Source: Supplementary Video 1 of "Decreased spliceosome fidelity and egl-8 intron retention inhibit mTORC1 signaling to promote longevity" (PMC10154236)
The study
The authors use C. elegans genetics, RNA sequencing and imaging to study how two interacting RNA splicing factors, RNP-6 (the worm PUF60) and RBM-39, affect splicing, stress responses and lifespan. A screen for suppressors of an rnp-6 mutation gave an RBM-39 variant with serine 294 changed to leucine (S294L).

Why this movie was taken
It follows the localization imaging of fluorescently tagged RBM-39 and shows the S294L variant over time in the worm. The single greyscale channel is the tagged RBM-39(S294L) protein; brighter means more of it. The supplement calls the tag mNeonGreen, whereas the main text describes mKate2-tagged RBM-39, so the fluorophore is unsure. The body region, worm stage and any other mutation in the strain are not stated for the movie. There is one panel, 7 frames, with a printed clock from 0 to 30 s (about 5 s per frame if evenly spaced). White arrows were added by the authors to mark two sites. Scale bar 20 µm (the unit is garbled in the supplement).

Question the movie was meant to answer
How is RBM-39(S294L) distributed within cells, and does that distribution change or stay the same over half a minute?

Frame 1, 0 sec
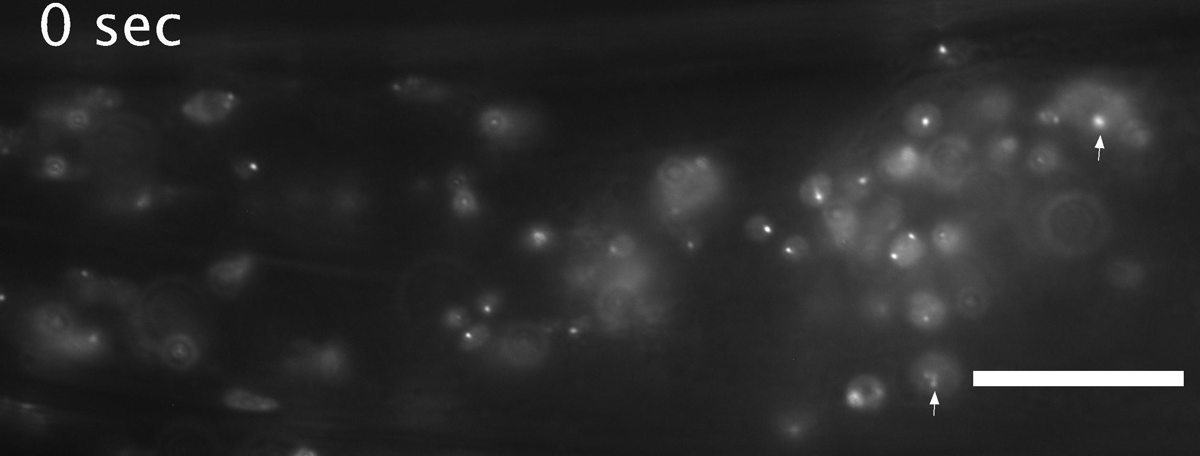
The cells here are live *C. elegans* somatic cells, and the round bodies about 3-4 µm across that hold tagged RBM-39(S294L) are most likely their nuclei. The crowding of small nuclei suggests a ganglion, perhaps in the head, though the body region is not stated. RBM-39 is an SR-like, RNA-binding splicing factor. In other systems its relatives work with U2AF- and PUF60-type proteins to help the spliceosome recognise 3' splice sites, and they concentrate in nuclear speckles, condensates of splicing factors that exchange molecules with the nucleoplasm. S294L was found as a suppressor of an *rnp-6* mutation, so the question is whether the variant is still nuclear, and whether its arrangement holds over 30 s.

At time zero the protein occupies two pools: a dim, diffuse nucleoplasmic pool and compact foci, mostly under 1 µm. Many nuclei have one dominant focus, often near the edge; one has two at separate edges, and the lower arrowed nucleus holds a small cluster. A neighbouring nucleus has a dark interior, possibly a nucleolus excluding the protein. Between nuclei there is only weak haze, much of it probably out-of-focus light. The foci could be speckles, other condensates or aggregates; one frame without wild type or a second marker cannot distinguish these, or show what S294L changes.

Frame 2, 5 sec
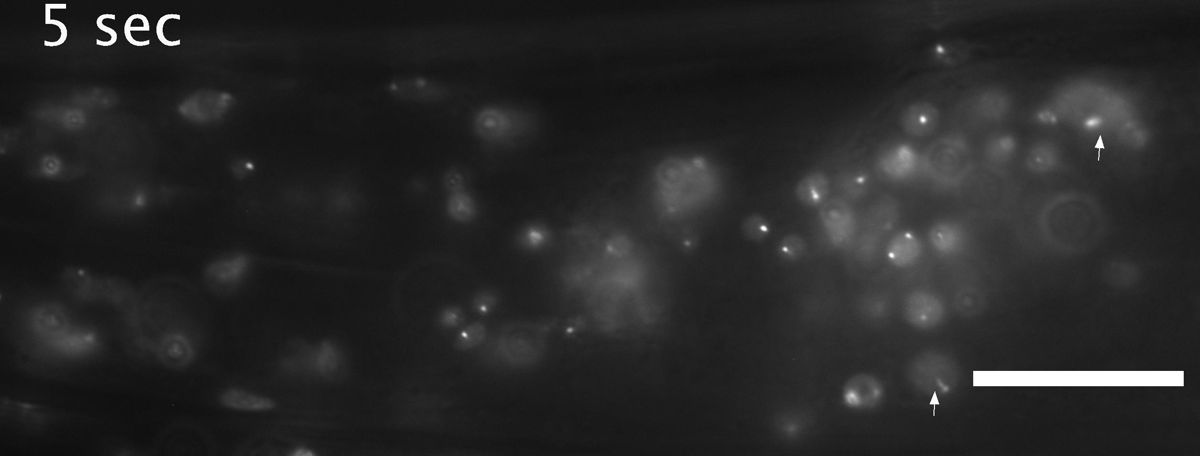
Tagged RBM-39(S294L) keeps its two pools, but the foci at both arrowed sites are mobile within 5 s. In the lower arrowed nucleus, the small cluster has shifted about 1.4 µm relative to its nucleus, toward the nuclear edge, and now appears as a short, tilted streak. The nucleus and its neighbours moved only about 0.3 µm, so worm drift cannot account for this. The upper arrowed focus, at the margin of a broad diffuse body, goes from a dot to an elongated or paired shape, and its centre moves about 0.5 µm beyond the drift of that body. Elsewhere bright foci mostly hold position to within about 0.2 µm, including the two at the edges of one nucleus.

So mobility differs between foci, perhaps because some are anchored to chromatin or the nuclear edge and others are free in nucleoplasm. A step of 1.4 µm in 5 s crosses about a third of a small nucleus. It could reflect a loose condensate, a drifting aggregate, nuclear rotation, or different foci passing through focus. Two frames cannot establish fusion, splitting or active transport.

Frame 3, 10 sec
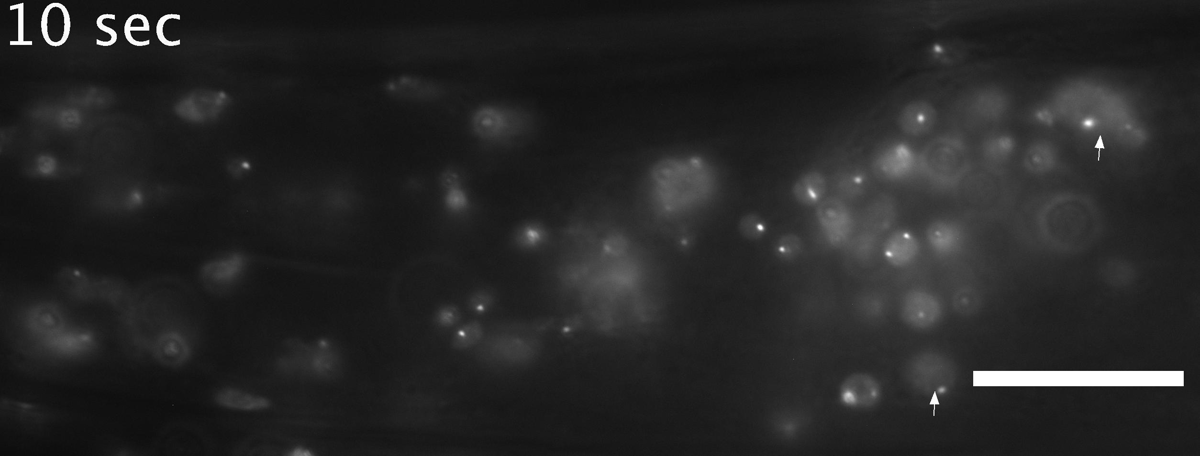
The two arrowed RBM-39(S294L) assemblies become compact again, while most foci keep their places. The upper one, elongated or paired at 5 s, is now a single bright dot that has slipped only about 0.2 µm further within its surroundings, so its earlier 0.5 µm step was mostly a single jump. The lower streak has shortened to a dot at the same nuclear edge, so its earlier 1.4 µm shift was not followed by another. Rounding would fit a liquid-like condensate relaxing or small foci coalescing, but two bodies aligning along the viewing axis, or one slipping out of focus, would look the same.

The nuclei shift together by about 0.2-0.4 µm, probably from slight worm movement, and their foci travel with them. The nucleus with two edge foci keeps both, with the same spacing, suggesting those foci are confined or tethered. One or two ring-like nuclei now look filled while other rings persist, most simply because focus changed rather than because protein redistributed. The protein thus remains split between nucleoplasm and foci, with no sign of export or wholesale dissolution.

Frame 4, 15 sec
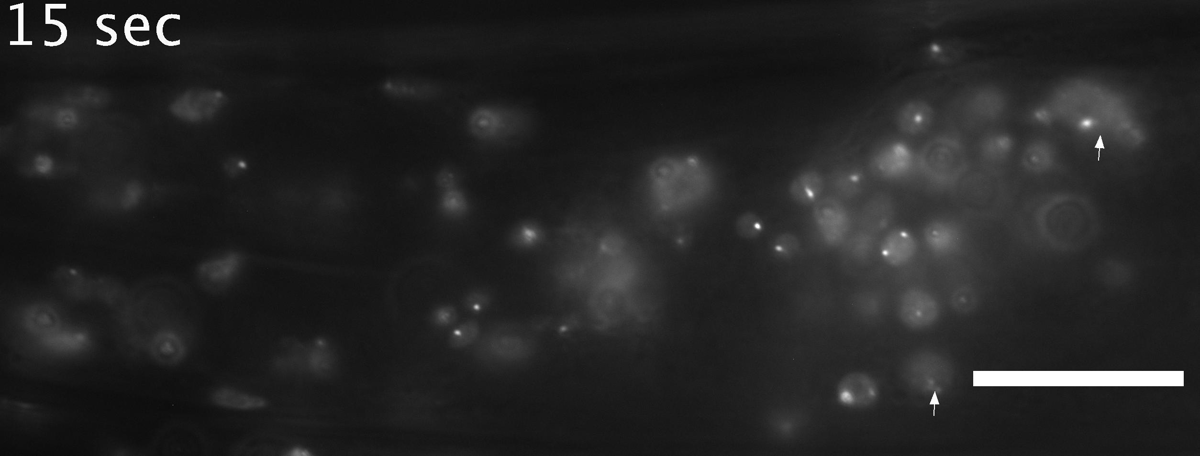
In the lower arrowed nucleus, the RBM-39(S294L) assembly changes again: the single dot of 10 s is replaced by two fainter foci about 1 µm apart, one near the same edge and one further inside. Cluster, streak, dot, then pair argues against the 10 s rounding being a lasting fusion. More likely, two or more small bodies move relative to one another, sometimes overlapping in the image. A condensate dividing is possible, but 5 s sampling in one focal plane cannot tell splitting from separation. The lower brightness probably reflects partial defocus or signal shared between bodies; it need not mean protein was lost.

Elsewhere the foci stay put within nuclei that drift together by about 0.3 µm. The two-focus nucleus keeps its spacing, a neighbouring nucleus keeps its elongated focus at the same tilt, and the upper arrowed focus stays close to its place. The rearrangement is therefore local to one nucleus, while the nucleoplasmic pool and most foci persist.

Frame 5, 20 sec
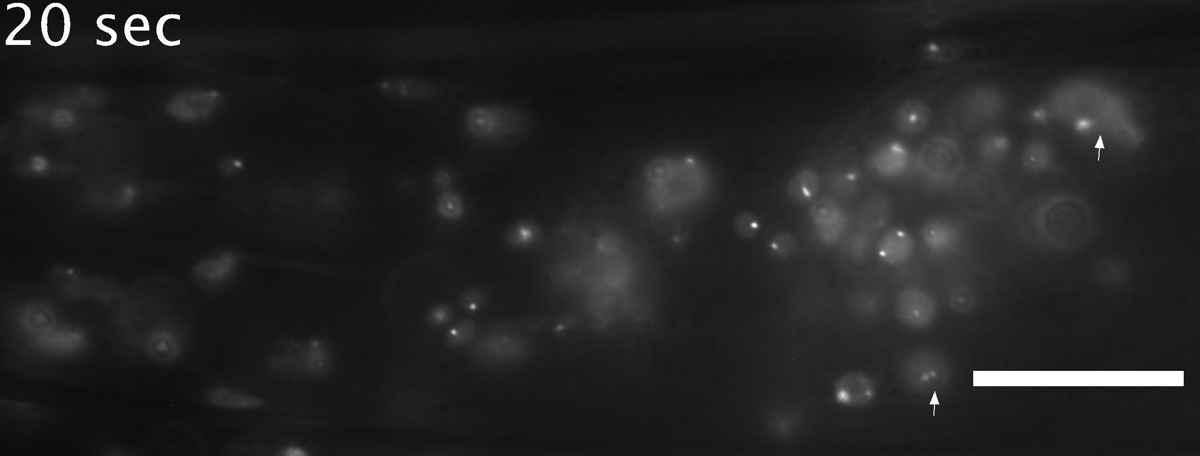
The RBM-39(S294L) foci in the lower arrowed nucleus stay highly mobile, and they now move back inward. The pair, near the nuclear edge at 15 s, lies closer to the centre, about 0.7-0.8 µm apart and almost side by side. Relative to the nucleus, the outer focus must have moved about 1.6 µm and the inner one 0.6-0.9 µm, whichever is matched to which, provided these are the same two bodies. This reversal weakens the idea of steady transport toward the edge and fits irregular motion within the nucleus, although rotation of the pair or whole nuclear contents remains possible. Both foci are also brighter, supporting the earlier reading that their dimming was largely defocus.

Other nuclei drift together by about 0.3 µm while their foci keep their arrangement: the two-focus nucleus holds its spacing near 2.5 µm, and the elongated focus keeps its tilt. The upper arrowed focus moves only about 0.2 µm beyond this drift. The mobile foci are thus an exception within a persistent nuclear pattern, perhaps because they are less tightly tethered.

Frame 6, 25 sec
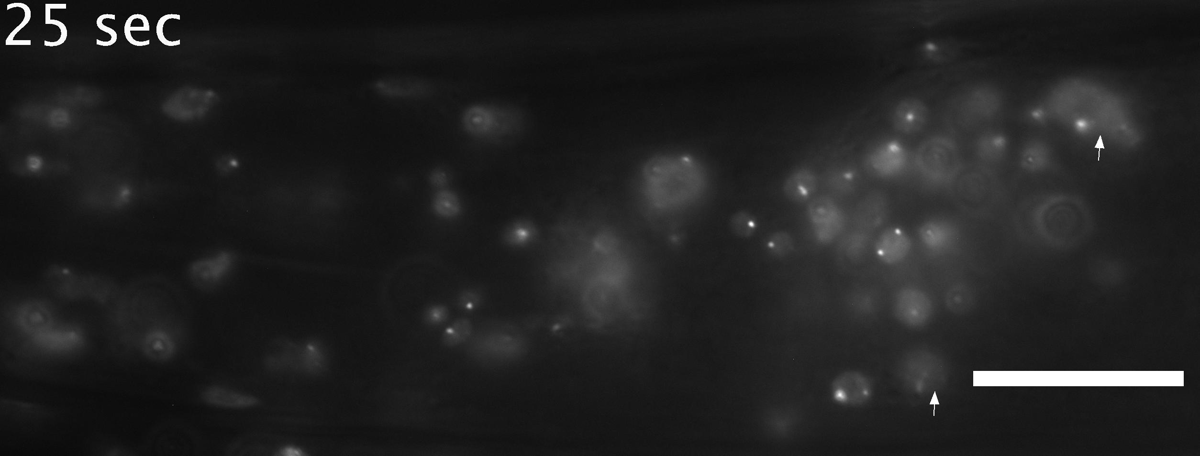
The RBM-39(S294L) assembly in the lower arrowed nucleus reverses again, and most of its visible signal moves back toward the nuclear edge. The side-by-side pair of 20 s is replaced by one dim, elongated body about 1.2 µm from the pair's former centre after allowing for a shared drift of about 0.3 µm, and a much fainter spot that stays further inside. If these are the same two bodies, they have separated from about 0.7 to 1.2 µm. The elongated body also sits more than 1 µm along the margin from the 10 s dot, so it has not returned to the same site. Out, in, then out again fits irregular motion within the nucleus better than steady transport, though rocking of the nuclear contents remains possible. The elongation could be overlapping bodies, defocus or motion during the exposure, so the faintness shows neither fusion nor dissolution.

The adjacent nucleus keeps both of its foci at nearly unchanged spacing, which argues against local tissue movement as the cause. The other two-focus nucleus also holds its 2.5 µm spacing, and the upper arrowed focus barely moves beyond the drift in this interval. Most foci thus remain confined, and the nucleoplasmic pool persists around them.

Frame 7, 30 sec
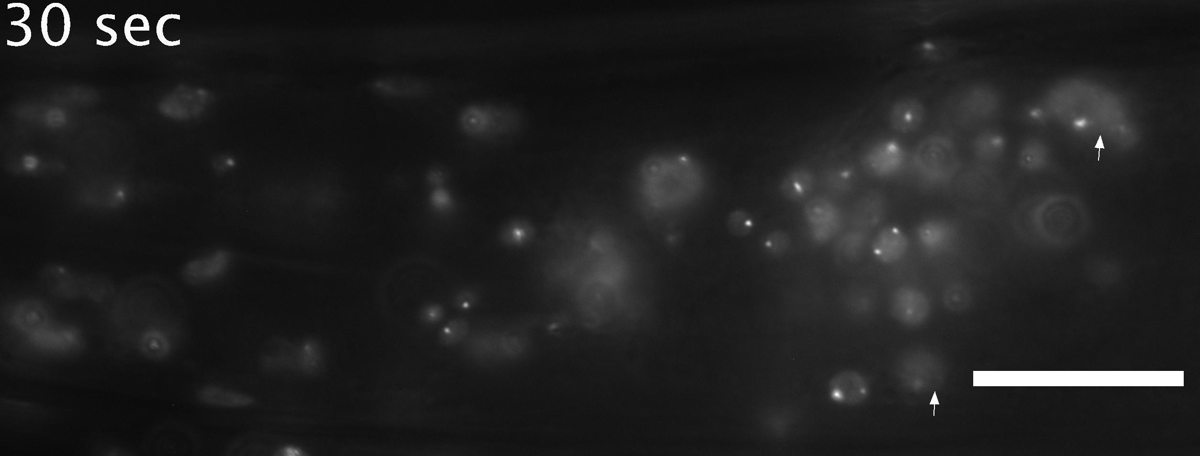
Tagged RBM-39(S294L) ends the half-minute as it began, in a diffuse nucleoplasmic pool and compact foci. The assembly in the lower arrowed nucleus makes no new large excursion: it stays where it was at 25 s after allowing for a shared drift of about 0.3 µm. Its faint streak becomes a blurred, rounder spot, and the fainter inner spot is no longer distinct, which could be relaxation, overlapping foci or defocus. Its motion is therefore intermittent, with micrometre steps in some intervals and little net displacement in others. The upper arrowed focus lengthens slightly again with little movement in this interval, but since 0 s it has shifted about 0.6-0.8 µm relative to its surroundings, most of it in the first 5 s. It is thus mobile too, over a shorter range.

The neighbouring two-focus nuclei keep their spacing, and most bright foci end within about 0.4 µm of where drift alone would put them, so stability is the rule and mobility the exception. The variant remains mainly nuclear, without visible export or wholesale dissolution; the gradual fading of the whole field since 0 s, background included, need not mean protein loss. Persistent foci could still exchange molecules with the nucleoplasm; FRAP would test that. Wild-type RBM-39 is needed to show whether S294L alters this pattern.

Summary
RBM-39 is an SR-like splicing factor. Human RBM39 associates with nuclear speckles and helps select 3' splice sites (PMC10477243), and spliceosomal proteins exchange between nucleoplasm and nuclear bodies. Here, tagged RBM-39(S294L) occupies round bodies that are most likely somatic nuclei, as a dim diffuse pool plus compact foci, often one or two per small nucleus. This arrangement persists from 0 to 30 s while the tissue drifts the same way by about 1 to 2.4 µm, depending on the region, and the whole field, background included, slowly fades.

The clearest change is in the lower arrowed nucleus. Its cluster (0 s) becomes a streak displaced about 1.4 µm (5 s), a dot at the edge (10 s), two fainter foci (15 s), an inward pair (20 s), a dim outer streak with a fainter inner spot (25 s) and a blurred spot (30 s). Irregular motion of small bodies, or rocking of nuclear contents, explains this better than steady transport. The upper arrowed focus is also mobile: it steps about 0.5 µm beyond the drift in the first 5 s, ends about 0.6-0.8 µm from its starting place, and fluctuates in shape. Elsewhere, bright foci mostly stay within about 0.4 µm of their drift-corrected places, possibly tethered.

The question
The movie answers partly. RBM-39(S294L) appears mainly nuclear, divided between nucleoplasm and foci, and that overall distribution lasts 30 s; comparing 0 s with 30 s shows this best. Individual foci are not all static: the lower arrowed nucleus rearranges in the 5, 10, 15, 20 and 25 s frames, and the upper arrowed focus shifts most in the 5 s frame, in keeping with the authors' description of both sites as highly dynamic. A nearby two-focus nucleus keeps its spacing near 2.5 µm.

Without a DNA or nuclear-envelope marker, nuclear placement is inferred, and single-plane imaging leaves apparent joining, splitting and fading ambiguous. Stable foci could still exchange molecules: in plant cells, the spliceosomal protein U1-70K refilled bleached speckles in less than 20 s (PMC2278372). The movie cannot identify the foci as speckles or show what S294L changes without wild type.

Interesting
1. Foci differ in mobility between adjacent nuclei. Anchoring to chromatin or the nuclear edge may vary with cell type or transcriptional state. The difference is fairly clear, but its cause is a guess. Fast 3D tracking with chromatin and lamina markers, with and without transcription inhibition, would test it.

2. Some small nuclei hold two bright foci near separate edges, with constant spacing. They could mark two homologous gene loci or two tethered bodies. The spacing is well supported; the loci are speculative. DNA FISH for abundant splicing-related genes, such as snRNA or spliced-leader loci, plus a speckle marker, would distinguish these.

3. A few larger bodies, about 7-8 µm across, have broad or granular signal. One lacks an equally dominant focus, whereas the upper arrowed one has a single bright, mobile focus at its margin. Larger nuclei may partition RBM-39 differently between condensates and nucleoplasm. My confidence is low, because defocus blurs foci and these may not be single nuclei. Confocal stacks with cell-type and DNA markers, in wild type and S294L, would test this.

